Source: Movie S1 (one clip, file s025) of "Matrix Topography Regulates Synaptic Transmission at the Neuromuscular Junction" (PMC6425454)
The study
The authors grow mouse skeletal myoblasts (primary or the C2C12 line) into myotubes on Matrigel-coated poly(urethane acrylate) that is flat or has grooves 200 or 1600 nm wide. Mouse neural stem cells are added on top in the cocultures; controls have myotubes only.

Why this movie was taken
It belongs to the functional tests, in which glutamate (excitatory neurotransmitter) or curare (tubocurarine, which blocks acetylcholine receptors) is added while the culture is filmed. The caption does not identify the clip. The horizontal texture suggests a grooved substrate. Being last in the file order, it may be a C2C12 control without neural stem cells treated with curare, but cell type, groove width, drug and presence of neural cells are all unsure. Single panel, light microscopy on an inverted microscope, no fluorescent markers; the pinkish colour reports nothing specific. Recorded at 30 fps according to the methods; many frames are repeats. A small clock at top right is hard to read. No scale bar; time of drug addition not given.

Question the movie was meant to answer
Is there movement in the culture, where, and does it change in any way during the recording?

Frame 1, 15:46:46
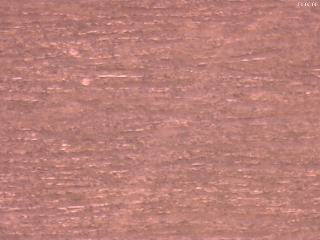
The culture is a dense sheet of skeletal muscle cells, probably myotubes, lying nearly parallel, as expected if grooves beneath guided the myoblasts as they elongated and fused. Fine streaks run along one common axis, although some of this texture could be the substrate itself, and individual cell borders, nuclei and striations cannot be resolved.

In a mature myotube, depolarisation of the membrane makes the voltage sensor Cav1.1 open RyR1, calcium leaves the sarcoplasmic reticulum, and myosin pulls on actin until SERCA pumps the calcium back. A motor neuron normally triggers this through acetylcholine receptors, but cultured myotubes can also fire and twitch unaided. The drugs separate these routes: glutamate should act mainly by exciting neurons, if any are present, while curare should stop twitches driven by acetylcholine and spare those the muscle generates itself. Which drug, if either, applies here is unknown.

At this moment the layer looks continuous and aligned, with no obvious tears or widespread rounding. A few round, refractile bodies sit on or among the fibres, probably loosely attached or dying cells; their identity is uncertain, but one attached to a myotube would be carried along by its shortening. A single frame cannot tell whether the muscle is resting or contracting.

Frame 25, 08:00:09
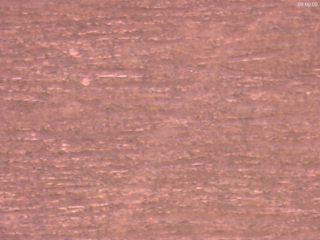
One muscle fibre is probably already twitching within this first second. It is the strip that carries the long bright edge and runs between the two round bodies. Its texture sits in a pulled-in position at the start, relaxes over the next 0.4 seconds and is pulled in again by about 0.6 seconds. That would be one beat roughly every half second, but a single cycle is weak evidence, because the fine detail softens across the whole field just afterwards, which is an image-quality change and not a response of the cells.

The round bodies and the rest of the sheet keep their places, so any shortening is confined to that strip and far smaller than a round body's width. The in-frame clock reads 00:00:00. A twitch this small would fit a myotube firmly held along its length by the substrate, with calcium release engaging enough cross-bridges to tighten the fibre but not to move its neighbours. Nothing here bears on a drug yet.

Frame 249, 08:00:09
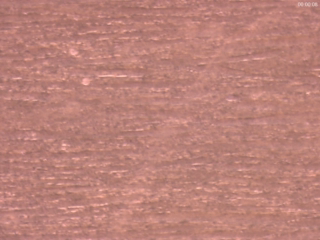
Three separate muscle fibres twitch rhythmically while the rest of the sheet stays still. The fibre carrying the long bright edge, between the two round bodies, beats about twice a second. A second fibre, near one margin of the field, beats about 1.5 times a second, and a third, near the opposite margin, gives four beats 1.4 to 1.7 seconds apart, weak at first and stronger by the end. Each moving zone is a narrow strip along the common axis, up to nearly half the field long, as expected for a single myotube or a tight bundle.

In each beat the two sides of the strip move toward each other, which is shortening; the near end of the bright edge shifts by only about a twenty-fifth of a round body's width. Cytosolic calcium is therefore probably rising and being cleared by SERCA in each cycle. The three rhythms are unrelated in timing, so the fibres fire independently and neither a shared pacemaker nor stage vibration can explain them. The images refresh only about six times a second, so the fastest rate could be underestimated. The in-frame clock reads about 00:00:08.

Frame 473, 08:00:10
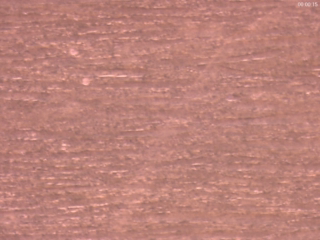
All three fibres keep twitching through about 15 seconds on the in-frame clock. The fibre with the bright edge gives about 15 beats in these seven seconds, close to two per second, and the second fibre about 11, near 1.45 per second, both with little change in strength. The third fibre gives only five, and its interval lengthens from about 1.5 to 2 seconds, yet each beat becomes larger, reaching full size by about 11 to 12 seconds.

Slower, larger beats could mean that the longer rest lets the sarcoplasmic reticulum refill and the voltage-gated channels recover more fully, so that each action potential releases more calcium; that is a guess, since calcium is not reported here.

Most neighbouring fibres remain still, including the paired bright spots farther along, so excitation does not spread across the sheet. The beating precedes any visible intervention. It could come from the myotubes' own firing or from separate neural inputs if neural cells are present.

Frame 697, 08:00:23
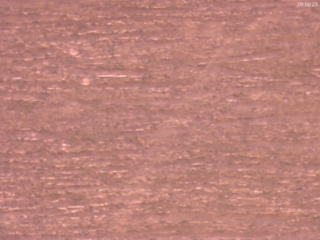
The three fibres beat on through about 23 seconds on the in-frame clock. The fibre with the bright edge holds about 2.07 beats per second and the second about 1.44, while the third now beats strongly every 1.6 to 1.9 seconds. Its slowing has ended, and its intervals begin to shorten.

The lower round body beside the bright edge changes shape. Its base, on the side away from the fibre, goes from smoothly rounded to slightly pointed and loses some brightness, and it keeps that shape over the last few seconds. The upper round body, imaged in the same way, stays constant, so the change is probably real. A loosely held cell may be tilting, or a dying cell may have pushed out a small bleb as its cortex weakened.

This body does not visibly move with the beating fibre next to it, so it is probably not firmly attached to the shortening part. Its change is slow and steady, unlike the twitches.

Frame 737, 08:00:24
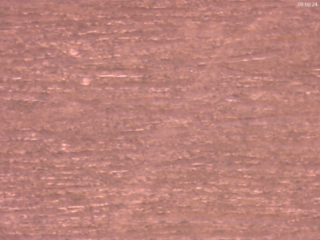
The fibre with the bright edge twitches two or three times in this second or so, and the second fibre about twice. The third fibre starts its next beat only at the very end, about 1.9 seconds after its last. The three remain out of step, so each is still setting its own time.

Each twitch is small and brief: the near end of the bright edge slides along the fibre axis by a few hundredths of a round body's width and returns within half a second. That fits a full cycle of calcium release, shortening and SERCA-driven relaxation in a fibre well anchored at its sides.

The lower round body keeps its slightly pointed base without moving along the fibre. A bleb driven by cortical pressure often changes within seconds, so this steadiness favours a tilted, loosely held cell, though only weakly.

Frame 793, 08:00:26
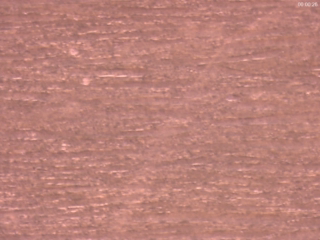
The three fibres go on beating as the in-frame clock reaches about 00:00:26. The fibre with the bright edge gives about four beats, the second fibre three and the third two, 1.5 seconds apart. The third fibre's interval is shortening again after its slowest phase, while the other two change little. Fibres lying beside each beating strip do not follow it, so there is no sign of electrical or strong mechanical coupling across the sheet.

The lower round body now looks slightly pinched at its waist, with its pointed base fading. The nearby upper body does not change, so this is probably a real rearrangement rather than image noise. It proceeds over seconds and without displacement along the beating fibre, so the twitches are not simply dragging it. A cell tilting, flattening or blebbing would each fit, and its identity is unknown.

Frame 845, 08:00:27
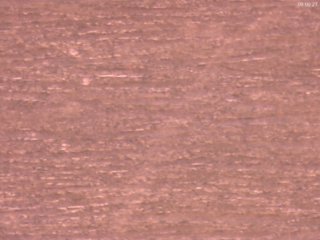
The fibre with the bright edge twitches about three times, the second fibre twice and the third once, as the in-frame clock reaches about 00:00:27. Each strip draws inward toward its own middle, while the bodies on either side and the paired spots farther along stay put. Active myotubes can tug on one another through shared adhesions and matrix, but here the movement dies out within roughly one fibre's breadth, so the stiff substrate probably absorbs most of the tension.

The lower round body's point is shorter and its waist remains, with the base still losing brightness. Because the change keeps going in one direction while the upper body stays the same, it is more likely a slow change in the cell than image flicker.

The beating remains regular in the two faster fibres. Whether neurons or the muscle membranes themselves set these rhythms cannot be seen.

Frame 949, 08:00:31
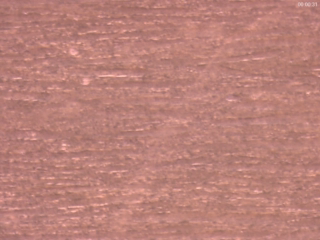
All three fibres keep contracting through about 31 seconds on the in-frame clock. The fibre with the bright edge gives seven or eight beats, the second fibre five and the third two, 1.7 seconds apart. Their sizes are steady, so there is no sign of fatigue or calcium depletion in half a minute of beating.

Between twitches each strip returns to the same place, and no seam widens and no fibre end retracts. The fibres therefore relax fully between beats, or nearly so, without building up a contracture, and their adhesions to the Matrigel-coated surface hold.

The base of the lower round body goes on dimming while the body stays in position, continuing its slow change of shape. Nothing has yet disturbed the culture, so this half minute serves as a baseline: three independent rhythms in an otherwise still sheet.

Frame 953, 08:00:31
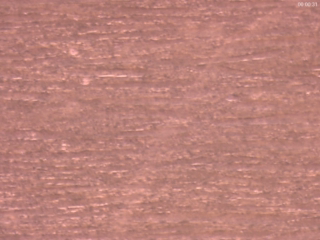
This moment lasts only about a seventh of a second (the in-frame clock still reads 00:00:31), less than a single beat of any of the three active fibres. The fibre with the bright edge is relaxing from a twitch that was near its peak at the start, and the second fibre is near the peak of its own. The third is between beats, again showing that the three do not fire together.

The rest of the sheet, the two round bodies and the paired spots hold their places. So short a view cannot show a change of rate, and the slight softening inside the lower round body is too brief to interpret.

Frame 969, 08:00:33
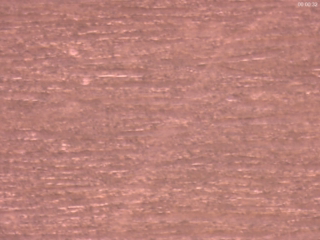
The three fibres keep twitching while the culture is gently disturbed for the first time, as the in-frame clock passes from 00:00:31 to 00:00:32. The fibre with the bright edge contracts once, together with a beat of the third fibre, while the second is between beats. At the same time the whole field brightens briefly, and several small loose particles scattered across the sheet begin to shift.

Particles far apart moving at one moment point to a stir in the medium above the cells. A drug being pipetted in would do this, but the movie does not show a pipette, and a bump or a change of light could contribute. The fibres themselves do not jump, so the stage has not moved and the adhesions hold. The lower round body continues its slow loss of brightness at the base. Half a second is too short to show a response of the muscle.

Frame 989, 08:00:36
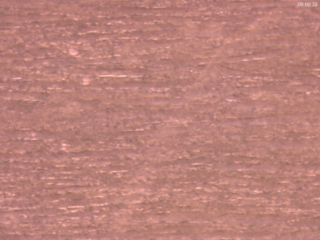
Loose particles across the sheet move to new positions while the fibres beneath keep their places and their beat (the in-frame clock still reads 00:00:32). The fibre with the bright edge twitches again about 0.4 seconds after its last beat, and the second fibre also contracts once, so neither has been stopped by whatever stirred the medium. The third fibre has just relaxed and is not yet due to beat.

The particles shift together although they are far apart, and the overall brightness wavers again. Flow in the medium, probably from something being added, explains this better than cell movement, because myotubes would move only what is attached to them. If a drug went in now, it would still need time to diffuse to the receptors, so an unchanged beat within the first second says little. The lower round body stays in place and keeps its slow change of shape.

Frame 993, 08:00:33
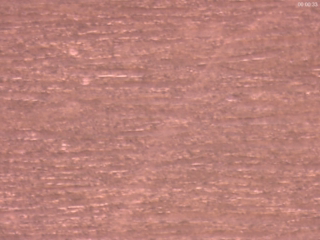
This moment lasts only about a seventh of a second, as the in-frame clock passes to 00:00:33, and it covers part of one beat. The fibre with the bright edge and the second fibre are both moving toward their next twitch, so the beating continues through the disturbance of the medium.

Away from the round bodies, two seams diverge at a shallow angle, probably where fibres cross or branch slightly off the common axis. The junction and the bright patches beside it keep their spacing, and this part of the sheet shows none of the rhythmic movement seen in the three active strips. Contraction is therefore a property of a few fibres, not of the whole layer. The silent ones could be less mature, electrically quiet or simply too firmly anchored to shorten visibly.

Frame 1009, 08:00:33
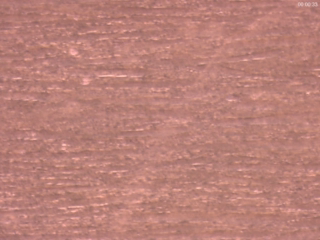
All three fibres contract within this half second (the in-frame clock still reads 00:00:33): the fibre with the bright edge twice, the second and third once each. The third fibre's beat comes about 1.5 seconds after its last, in line with its earlier intervals. The stir in the medium has therefore neither stopped nor triggered beating so far.

The loose particles are settling away from their former positions, and a faint dimming crosses one corner of the field, which again suggests something above the cells rather than in them. In a third area, far from the round bodies, a long dark seam and a shorter oblique one keep their length and angle. Most of the sheet is thus still, and contraction remains limited to three strips. The pinch in the lower round body remains, with its base still dimming.

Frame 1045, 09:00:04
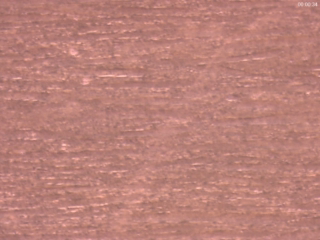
The fibres keep their rhythms just after the stir in the medium, as the in-frame clock passes from 00:00:33 to 00:00:34. The fibre with the bright edge gives two or three beats and the second fibre two, while the third is relaxed between beats. None has become weaker, so action potentials and calcium release in these fibres continue.

The small loose particles have not returned to where they were, which fits a push by moving fluid rather than a passing image artefact. If it marked the addition of curare, beating driven by acetylcholine should fail as the drug reaches the receptors; one second is too early to judge.

The pinch across the lower round body deepens as its base goes on dimming, while the upper body is unchanged. The change began before the stir, so the stir cannot have started it.

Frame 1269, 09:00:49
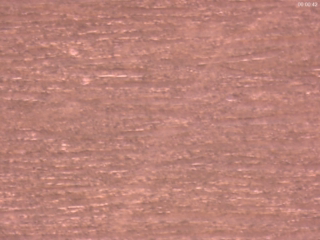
All three fibres are still beating as the in-frame clock passes from 00:00:34 to about 00:00:42, with no loss of strength since the medium was stirred. The fibre with the bright edge runs at about two beats per second and the second at about 1.42. The third gives six beats, its interval down to 1.2 to 1.4 seconds. This acceleration continues a trend already under way before the stir, so the stir did not cause it.

In nerve-muscle cocultures, curare stopped contractions at once and glutamate raised their frequency (PMC7599749). Neither appears here. If curare was added, these rhythms do not depend on acetylcholine receptors; if glutamate was added, no responsive neurons are driving these fibres. Addition itself is only inferred.

The lower round body is now clearly altered: its base is dim and slanted, and its upper part, next to the fibre, is brighter. The upper body is unchanged, so this is a real change in one cell.

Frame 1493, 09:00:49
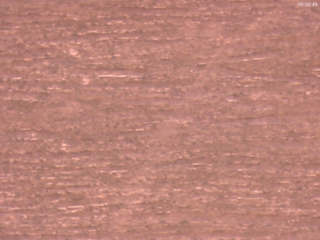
The three rhythms persist as the in-frame clock passes from 00:00:42 to about 00:00:49. The fibre with the bright edge gives about 15 beats, now slightly under two per second and, if anything, stronger. The second gives about 11. The third gives six, about 1.2 seconds apart, still quickening. About 17 seconds after the stir in the medium there is no block, no pause and no burst.

The third fibre's steady acceleration fits a slow depolarisation, or faster recovery between action potentials, in that one cell; both are guesses. The opposite, slight slowing of the first fibre argues against a common cause such as warming.

The two diverging seams and the long dark seam elsewhere keep their places, so silent fibres stay silent. The lower round body keeps its changed shape, with a dim curved base and a bright part near the fibre, and for these few seconds it alters little.

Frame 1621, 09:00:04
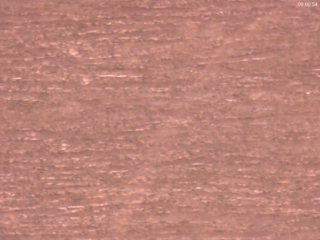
The three fibres contract on as the in-frame clock passes from 00:00:49 to 00:00:54, with about eight, six and four beats. The third fibre's interval is now 1.0 to 1.2 seconds. Full beating some 20 seconds after the stir in the medium argues against effective receptor block of these fibres, if a blocker was added then.

If this is the muscle-only control treated with curare, which is unconfirmed, continued beating is what one would expect: without neurons there is little acetylcholine to oppose, and the muscle's own action potentials still reach Cav1.1 and RyR1. C2C12 myotubes are known to contract spontaneously after long differentiation (PMC6555731). In a coculture, the same result would mean that these particular fibres are not driven by neurons, or that too little drug reached them.

The base of the lower round body dims further, leaving a thin curved rim, and its bright part stays on the side of the fibre.

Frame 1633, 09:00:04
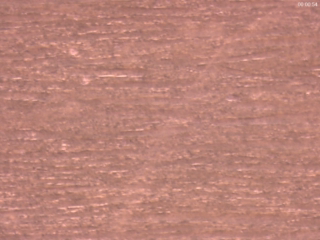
Each of the three fibres contracts about once in this 0.4 seconds (the in-frame clock still reads 00:00:54). The fibre with the bright edge and the second happen to peak together, and the third follows about 0.2 seconds later. Earlier they peaked in other orders, so this near coincidence is what independent rhythms produce from time to time and not a sign of synchrony.

The rest of the sheet and both round bodies hold their positions. The lower body keeps its dim, rimmed base; nothing further can be read in so short a time.

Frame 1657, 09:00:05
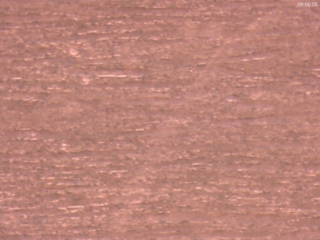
The fibre with the bright edge twitches twice, half a second apart, and the second fibre once, as the in-frame clock passes from 00:00:54 to 00:00:55. The third relaxes from its last beat and begins another about a second after it. Each strip lets go between beats, so calcium is probably being pumped back fast enough to keep up with two twitches per second.

The rim at the base of the lower round body is a little clearer while its centre is dim, as if the cell had become hollow-looking or tilted. The beating fibre beside it does not visibly drag it. Shortening stays small and local, so these fibres develop tension mostly against their own adhesions, with little effect on their neighbours.

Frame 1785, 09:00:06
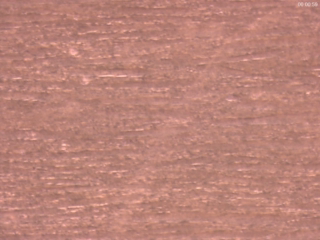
The three fibres are still beating at the end, as the in-frame clock passes from 00:00:55 to about 00:00:59. The fibre with the bright edge gives seven or eight beats and the second five or six. The third gives four, about 1.0 to 1.2 seconds apart, so it now beats nearly twice as often as in its slowest phase. Beat strength is undiminished in all three.

The muscle therefore goes on firing, releasing calcium and relaxing for about 27 seconds after the stir in the medium. No fibre stops, and no new fibre is seen to start. These few myotubes must have working contractile machinery, even though no striations can be resolved; why most of the sheet stays still, whether through immaturity, electrical silence or firm anchoring, remains open.

The lower round body loses more of its base, and its remaining bright part lies closer to the fibre.

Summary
The sheet is probably mostly myotubes, aligned by grooves beneath them, although some of the streaked texture may be the substrate. Most of it stays still, but three narrow strips along the common axis, each probably one myotube or a tight bundle, twitch rhythmically throughout. In each beat the two sides of the strip draw together and relax, by only a few hundredths of a round body's width. In such cells, depolarisation acts through Cav1.1 and RyR1 to release calcium, cross-bridges shorten the fibre, and SERCA restores rest.

The fibre with the bright edge, between the two round bodies, beats about 2.1 times a second, slowing slightly to just under 2. The second, near one margin, beats about 1.45 times a second, drifting to 1.4. The third, near the opposite margin, is weak at first, reaches full strength by about 12 seconds, slows to one beat in about 2 seconds and then quickens to about one per second. Their timing is unrelated. The images refresh about six times a second, so the fastest rate could be underestimated.

At about 32 seconds loose particles across the sheet shift together and the light flickers, probably because medium or drug is added. The lower round body slowly loses the brightness of its base from before that time to the end.

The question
Yes, there is movement: rhythmic contraction in three fibres, small and local, present from the first seconds to the last. It changes gradually: one fibre strengthens and speeds up, one slows slightly, and one hardly changes. No fibre starts or stops at about 32 seconds, and the third fibre's acceleration began before then.

The disturbance at 32 seconds is probably the addition. Other clips of the same study that I compared also show a shading disturbance near 31 to 34 seconds, but no pipette is seen here. If curare was added, these beats do not need acetylcholine receptors, which fits a muscle-only control. In nerve-muscle cocultures, curare stopped contraction at once and glutamate increased its frequency (PMC7599749). Which drug was used, and whether neural cells are present, the movie does not show.

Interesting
1. Three fibres in one aligned sheet keep three unrelated rhythms, so alignment has not coupled them. I am confident of this. Calcium imaging across the strips, with tetrodotoxin and then curare, would show whether each fibre paces itself through its own action potentials.

2. The third fibre slows and strengthens, then nearly doubles its rate, while the first slows slightly. I am confident of the change and unsure of the cause; a drift in that cell's membrane potential or calcium store is a guess. Voltage imaging, with a longer baseline and a vehicle control, would separate this from a drug effect.

3. The lower round body loses its compact outline over a minute, beginning before the disturbance, and its bright part ends nearer the beating fibre, while the upper round body does not change. It could be a dying cell blebbing, a loose cell tilting, or a cell starting to flatten. Uncompressed imaging with annexin V, a membrane-impermeant DNA dye and a neural or muscle marker would help.

